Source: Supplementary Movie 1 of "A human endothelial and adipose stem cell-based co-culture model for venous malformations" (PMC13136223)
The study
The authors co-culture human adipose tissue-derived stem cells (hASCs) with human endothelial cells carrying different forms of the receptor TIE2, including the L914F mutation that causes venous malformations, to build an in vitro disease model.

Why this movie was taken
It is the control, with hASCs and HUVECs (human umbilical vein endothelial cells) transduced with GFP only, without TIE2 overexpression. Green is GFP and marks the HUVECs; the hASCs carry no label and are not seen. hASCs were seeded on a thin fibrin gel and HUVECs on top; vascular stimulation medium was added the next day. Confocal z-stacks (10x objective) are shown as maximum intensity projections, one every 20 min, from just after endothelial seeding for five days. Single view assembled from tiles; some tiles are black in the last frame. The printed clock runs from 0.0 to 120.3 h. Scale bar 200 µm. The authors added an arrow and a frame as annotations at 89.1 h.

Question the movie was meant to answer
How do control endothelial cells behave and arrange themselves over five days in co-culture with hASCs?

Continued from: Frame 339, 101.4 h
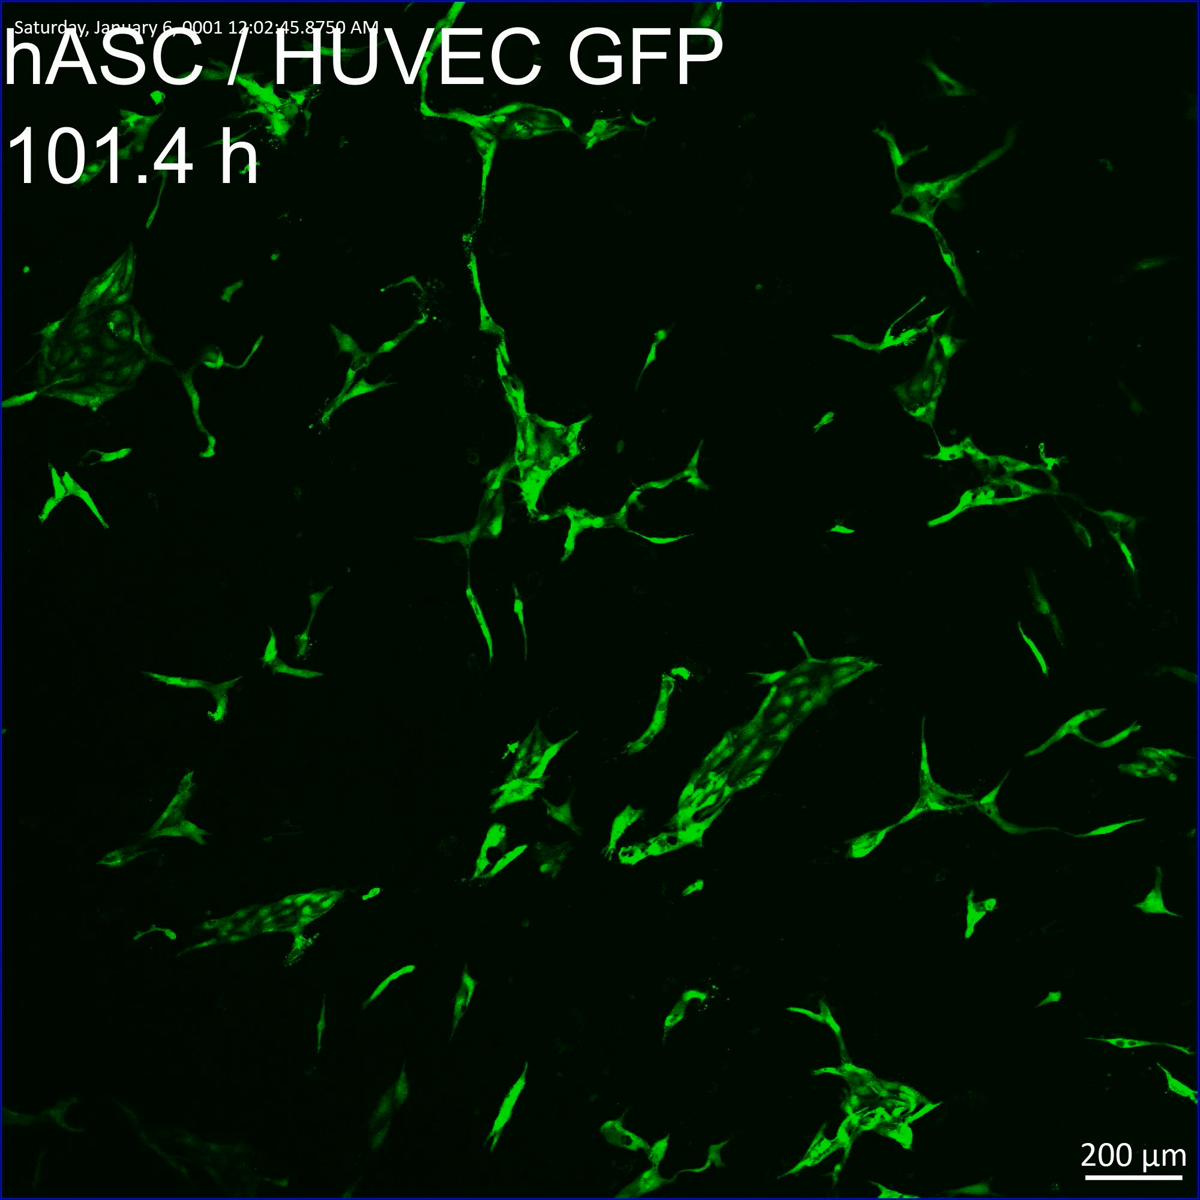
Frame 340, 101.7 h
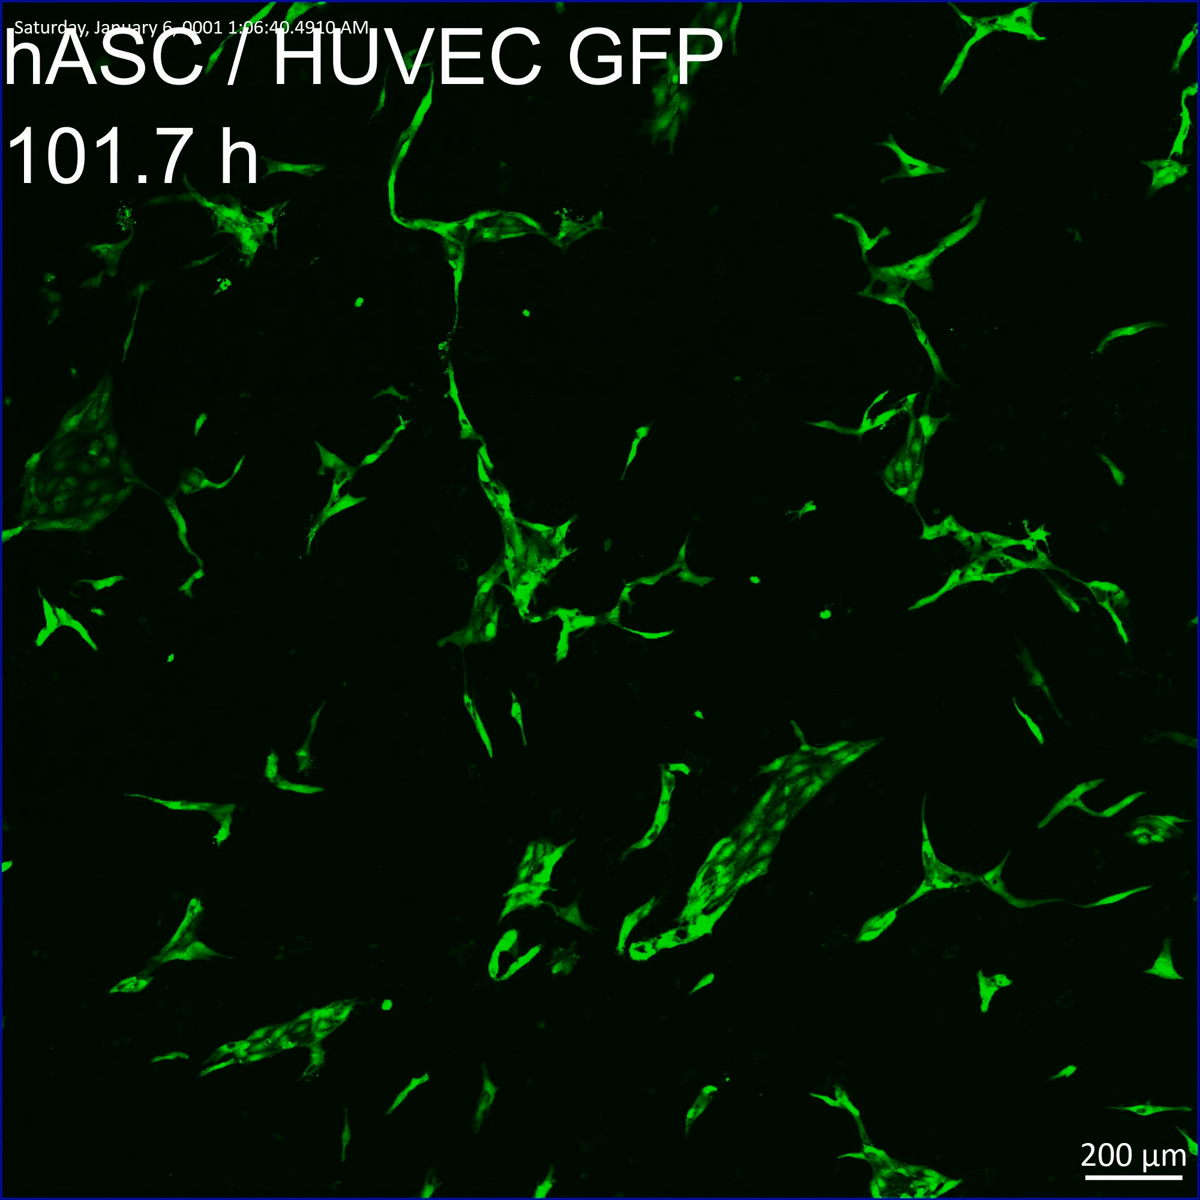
The endothelial structures came through another handling step largely intact, so thick cords and most thin contacts are anchored or joined firmly enough to resist it. The whole culture shifted with a turn of about 3.5° and the acquisition timestamp advanced about 64 min, so the displacement is not migration; a medium change is plausible. The tapered strip right of centre is unbroken and the island beneath the arrow site keeps its fine strand. The long cord still reaches the strip above, but only through the thin stretch that remains beaded where a cell is breaking up, so this link looks weak.

Isolated cells were less stable. Two small, lone cells, above the tapered strip and beside the lower-left island, have become compact and round, probably by retracting. Other round bodies appear on previously empty ground, perhaps loosened cells that resettled. Specks around the dying cell left of the long cord are largely gone, as if washed off.

Below the centre, two neighbouring cells now nearly enclose an elongated gap. In the upper right, the round hole in the branched group is still there but smaller. Neither can be called a lumen from a projection.

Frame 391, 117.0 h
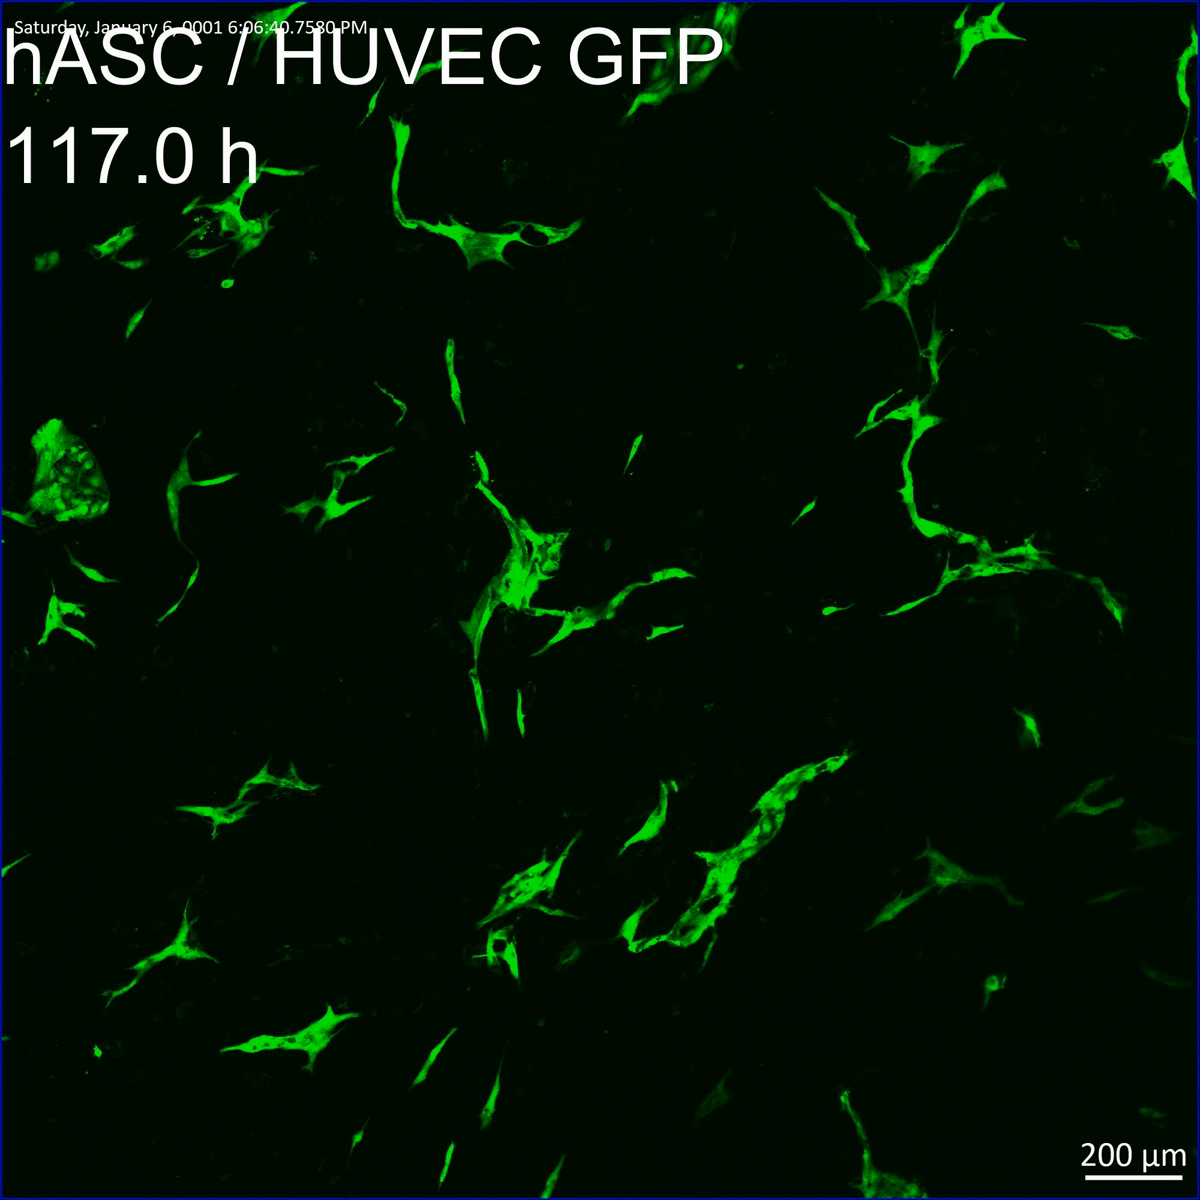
The endothelial sheets are contracting into narrower, denser structures while cell death helps cut weak links. The tapered strip right of centre keeps a width of about 70 µm until roughly 109 h, then thins to about 50 µm. Its area falls by about a quarter and its total GFP by about a fifth, so contraction is probably joined by some cell loss. The island at far left loses its tail and side link and rounds up. It shrinks by nearly a third after about 111 h while losing much less of its total GFP, as expected if cells mainly thicken under actomyosin tension, though focus may contribute.

The long cord fails: its thin link to the strip above parts by about 103–104 h at the beaded stretch, the stub retracts into a triangular strip, and a spindle then separates from the cord itself. In contrast, the domed island at the upper right draws out by about 112 h into a slender cord, part of a branched line roughly 1 mm long.

Hollows also change. The upper-right round hole closes by about 108 h after some 20 h, as its group contracts. Below the centre, the gap between two cells becomes a closed ring by about 106 h and is then divided, leaving one hole about 25 µm across that persists. A field-wide network is still absent.

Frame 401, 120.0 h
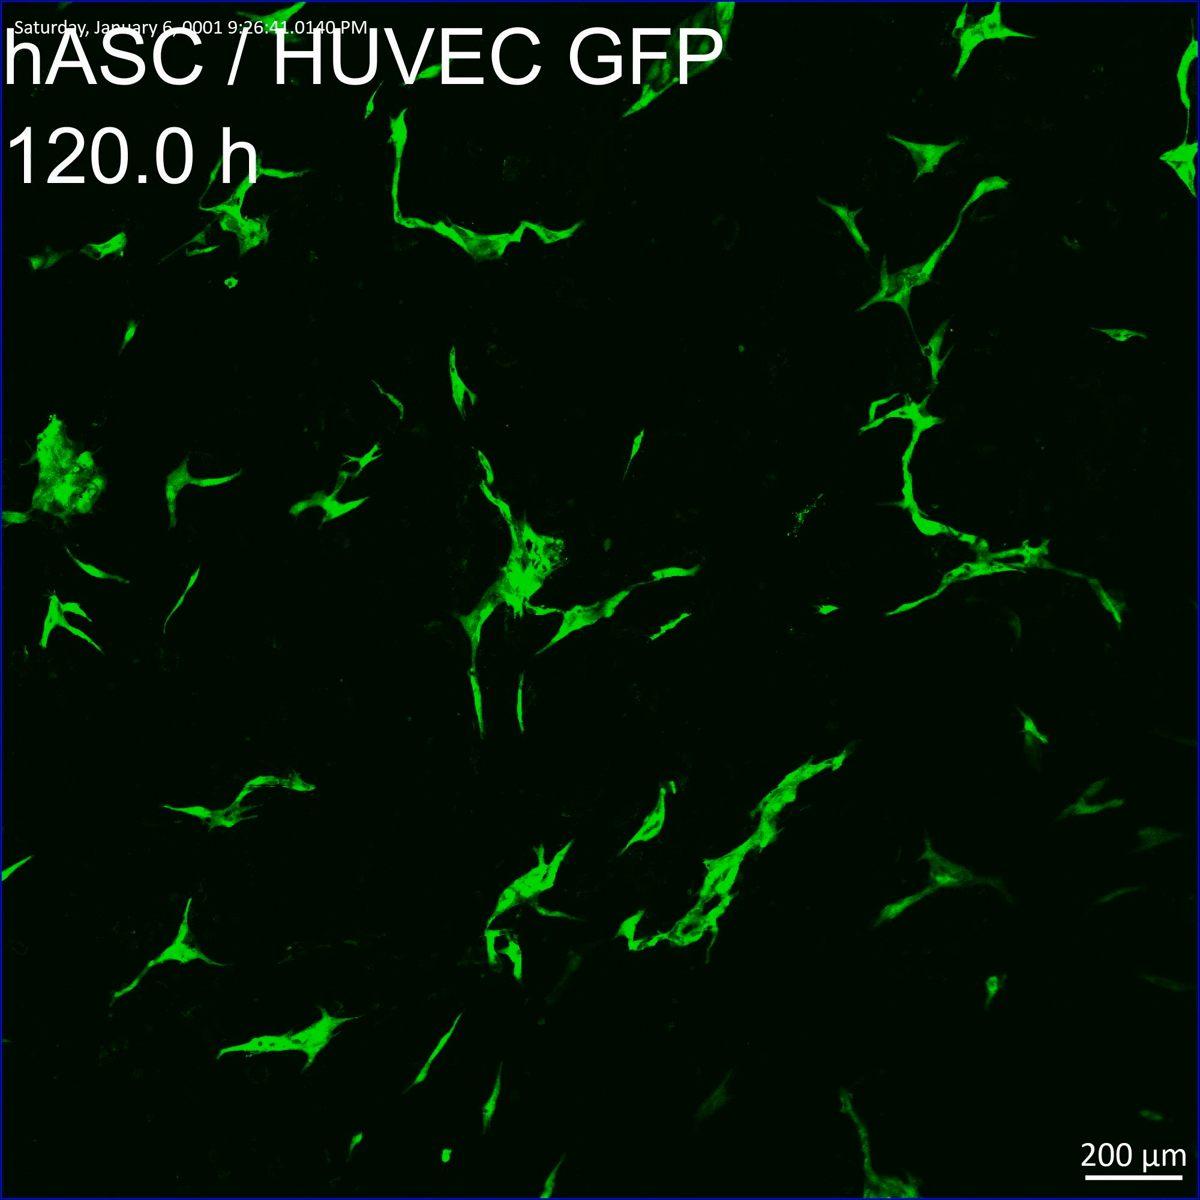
The endothelial cells are still contracting into denser, narrower structures as the five days end, and the long links mostly hold. The far-left island, rounded at 117 h, loses its smooth margin and shrinks into a compact, ragged mass, suggesting that rounding was a passing stage. Its area falls while its total GFP does not, so its cells are probably pulling inward and thickening faster than their edges can re-spread. The tapered strip right of centre narrows further, to about 46 µm, but stays continuous, and the branched line at the upper right keeps its thinnest strand.

Small contacts still turn over. Left of the long cord, a cell withdraws its tail from a spindle by about 117.9 h. Below the centre, a group draws out and now appears to meet the pair beneath it. That pair keeps its round hole, which widens slightly and has now lasted about 11 h, so it is a lumen candidate that a projection cannot confirm. The small loop on the triangular strip, by contrast, opens. A lone spindle right of the long cord ends as specks, probably apoptosis, while one near the bottom rounds up.

These control cells thus form local cords and islands, without a field-wide network.

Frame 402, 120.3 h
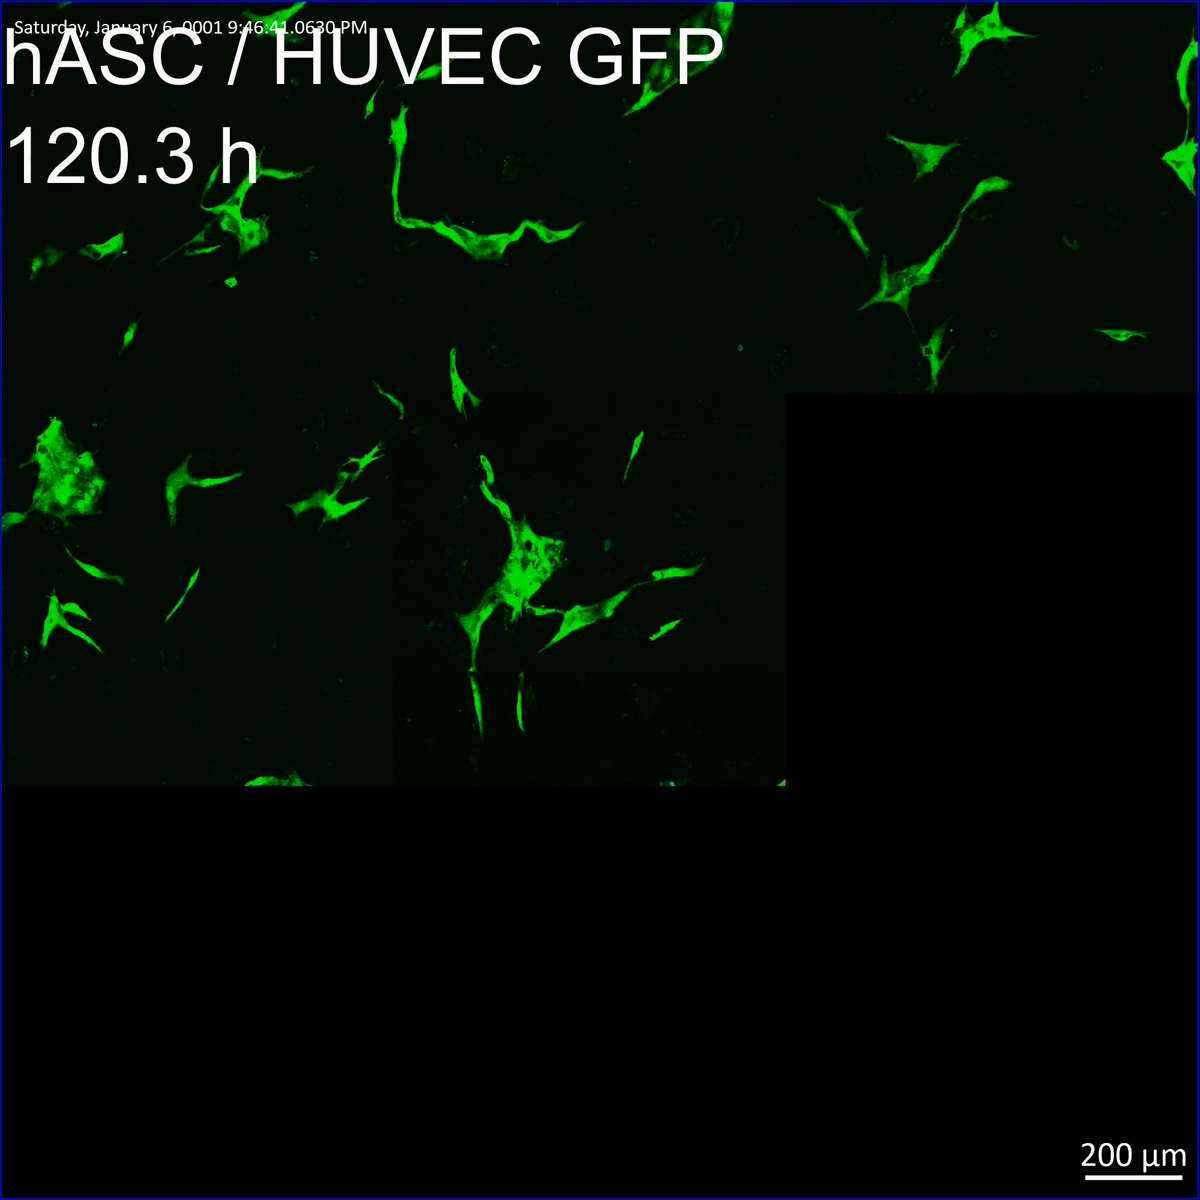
The endothelial cells held their arrangement over these last 20 minutes, as expected from earlier intervals, where islands and cords took hours to remodel. The dark lower and right-hand area is tiles that were not recorded, probably because the scan stopped early, so it says nothing about cell loss, and the tapered strip right of centre can no longer be assessed.

Where cells are still imaged, the long cord keeps its perforated centre and the slender link to the spindle on its right, the upper-left cord is unbroken, and the upper-right line keeps its thinnest strand. The far-left island stays ragged and compact, without re-spreading. Some lone spindles slightly shift or shorten their thin ends, so they are probably still motile.

The last complete view, at 120.0 h, therefore remains the endpoint: without added TIE2, these cells form local cords and contracted islands among single cells, with no field-wide network. The holes in some of these structures may be lumens, but a projection of cell-filling GFP cannot confirm it.

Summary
Endothelial cells build structure through migration, division, adhesion and contraction, probably balancing VE-cadherin junctions against actomyosin pull, with cues from the unseen hASCs; only GFP-filled shape is visible. At 0.0 h, cells are mostly single, and within 2–5 h they spread into spindles. Early chains form and break through 16 h. From 24 to 57 h, cells collect into islands, some with cobblestone packing, while divisions continue and short cords come and go. GFP coverage rises from about 3% of the field to 10% near 58–65 h, then falls to about 5.5% at 120 h. After about 77 h, islands narrow into cords, and by 84–91 h branched cords reach roughly 650–900 µm. At 95 h a sprouting tip joins an island at the framed site, but a cell in that link breaks into specks from about 100.5 h and the link parts by 103–104 h. From about 109 h, several sheets contract, while one upper-right island draws out into a cord. At 120 h, cords, contracted islands and single cells coexist. The printed clock advances 0.3 h per 20-min frame and skips pauses; acquisition stamps span about 140 h.

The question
Control HUVECs spread, divide, gather into cohesive islands, then partly remodel these into branched cords, without forming a field-wide network, and cover less ground in the last two days. The movie answers this clearly for one field: 0.0 h shows scattered cells, 31.8 and 63.3 h islands and short files, 91.5 h long cords beside islands, and 120.0 h the last complete endpoint. At 120.3 h only part of the field was recorded. Lumens are only partly answered. Many gaps collapsed, but one round hole about 40 µm wide lasted roughly from 86 to 107 h next to the arm the authors mark as a lumen, and another lasted from about 109 h to the end. The projection cannot show whether they are sealed. In the companion L914F movie, coverage peaks near 17% and is still about 14–15% at the end, in broad sheets, so the control is sparser and loses proportionally more. One field each, without wild-type TIE2 or HUVEC-only movies, cannot show what depends on TIE2 or hASCs.

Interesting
First, islands precede long cords and may supply their cells: the dense core right of centre narrows as its tail joins a cord (77–98 h). I am fairly confident of the sequence, less of the cell transfer. Nuclear labels and tracking, with VE-cadherin blockade, would test it.

Second, coverage declines through two processes. Between 65 and 101 h, before the field shifted, coverage fell by about 30% and mean GFP by about 25%, which suggests net loss of cells from the field. Late shrinkage is partly contraction: the far-left island lost over a third of its area after 111 h with nearly constant total GFP, while the tapered strip lost both. In other fibrin co-cultures, networks regress if growth factors or adipose stem-cell contact are missing (PMC6209673), so support may be limiting here. Nuclear counts, labelled hASCs and low-dose ROCK inhibition would separate these causes.

Third, cell death is not confined to lone cells: specks also appear in the linking cell of the long cord, so death may prune connections. Confidence that contact protects cells is therefore low, and at least one specked cell recovered. A live caspase-3/7 reporter, scored by neighbour number and by position in cords, would test it.

